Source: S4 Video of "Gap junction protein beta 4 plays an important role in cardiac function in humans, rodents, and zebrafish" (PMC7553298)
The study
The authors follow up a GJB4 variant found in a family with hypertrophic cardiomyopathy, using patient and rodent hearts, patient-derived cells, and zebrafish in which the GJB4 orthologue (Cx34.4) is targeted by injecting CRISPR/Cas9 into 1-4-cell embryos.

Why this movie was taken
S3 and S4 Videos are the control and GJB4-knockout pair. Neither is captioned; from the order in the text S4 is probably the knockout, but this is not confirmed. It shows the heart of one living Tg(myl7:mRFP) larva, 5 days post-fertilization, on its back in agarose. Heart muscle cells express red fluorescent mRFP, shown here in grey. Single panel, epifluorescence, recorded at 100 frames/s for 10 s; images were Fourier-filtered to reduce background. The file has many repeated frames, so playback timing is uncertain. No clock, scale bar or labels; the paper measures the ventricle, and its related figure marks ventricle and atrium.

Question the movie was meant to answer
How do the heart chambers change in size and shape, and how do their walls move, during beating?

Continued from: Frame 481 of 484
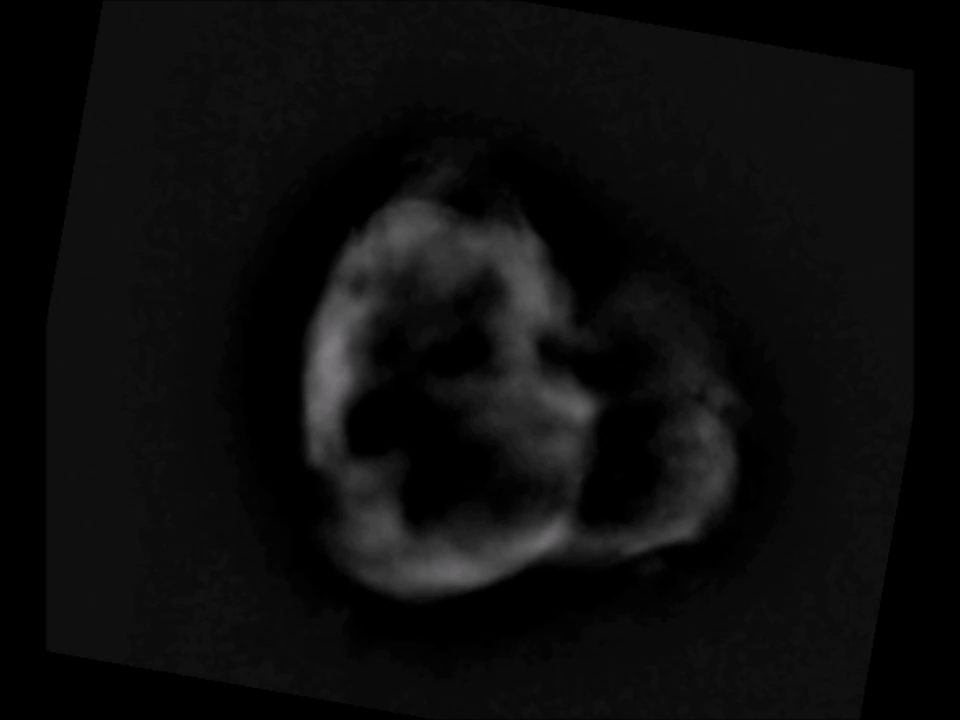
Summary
The larval heart works as two muscular chambers in series: the atrium collects venous blood and pushes it through the canal into the ventricle, which ejects it. In zebrafish larvae generally, the action potential starts in the atrium, crosses the canal slowly and then spans the ventricle rapidly [PMC4161048]. Here the chambers alternated throughout. The ventricle was filled and the atrium small around frames 35, 134, 353, 419 and 481; the ventricle was narrowed and the atrium large around frames 46, 123, 222, 287 and 441. Contraction thickened the wall beside the canal first (frames 144–167, 309–331 and 375–386), then the shoulder, roof, lower wall and outer wall, and an outflow cone opened late (frames 222, 298 and 441). During relaxation the atrial roof drew in while the ventricle widened (frames 1–35, 178–211 and 441–481). No arrest or loss of alternation was seen. The file holds only 44 distinct pictures, each repeated about 11 times, mostly in runs of four that progress through the beat; between runs a large part of a beat, or more, is missing. Steps such as frame 79 to 90, 167 to 178, 254 to 265 and 386 to 397 therefore join different beats. Beat rate, delays and durations cannot be read.

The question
The movie answers partly. Both chambers change size reciprocally: compare frame 134 (ventricle rounded, atrium small) with frame 287 (ventricle narrow and thick-walled, atrium wide). Ventricular shape also changes, through a bulging shoulder, a folded hollow beside the canal and a lower wall that alternates between bow and flat band. Motion of the outline is lopsided, because the outer ventricular edge barely shifts. The outer wall is not idle, however: its inner face moves inward and it thickens by roughly a quarter in this view. Filtering, a single projection and missing scale prevent volumes, ejection fraction or true wall thickness. The paired S3 movie shows the same alternation and a nearly fixed outer edge, but the genotypes are unconfirmed and there is one heart of each, so no feature can be assigned to Cx34.4 loss.

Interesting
1. The outer ventricular edge stays nearly still while the wall behind it thickens, and the S3 heart does the same. Regional weakness is therefore unlikely; anchoring to neighbouring tissue or the viewing angle is more probable. I am fairly sure of the pattern, less so of its cause. Unfiltered light-sheet imaging of several genotyped larvae would separate these.

2. Shortening appears first beside the canal, with a fold there while the shoulder still bulges (frames 144–167, 309–320 and 375–386). The order recurs in three runs and fits activation entering from the canal, but a similar pinched shape also appears during filling (frames 419 and 481), so passive folding around a stiff canal contributes. My confidence is moderate. Simultaneous voltage and strain mapping at full frame rate could decide.

3. The outflow cone opens late in contraction, is still open as the ventricle starts to relax (frames 254 and 451) and shrinks during filling. This is what an elastic outflow would do: the teleost bulbus swells with ejected blood and recoils, and its smooth muscle is already present at 4 days [PMC4735684]. Because mRFP marks heart muscle, the visible walls are probably the myocardial base, and tilt is not excluded. My confidence is moderate. Labelled blood cells and a smooth-muscle reporter, imaged in three dimensions, would test this.

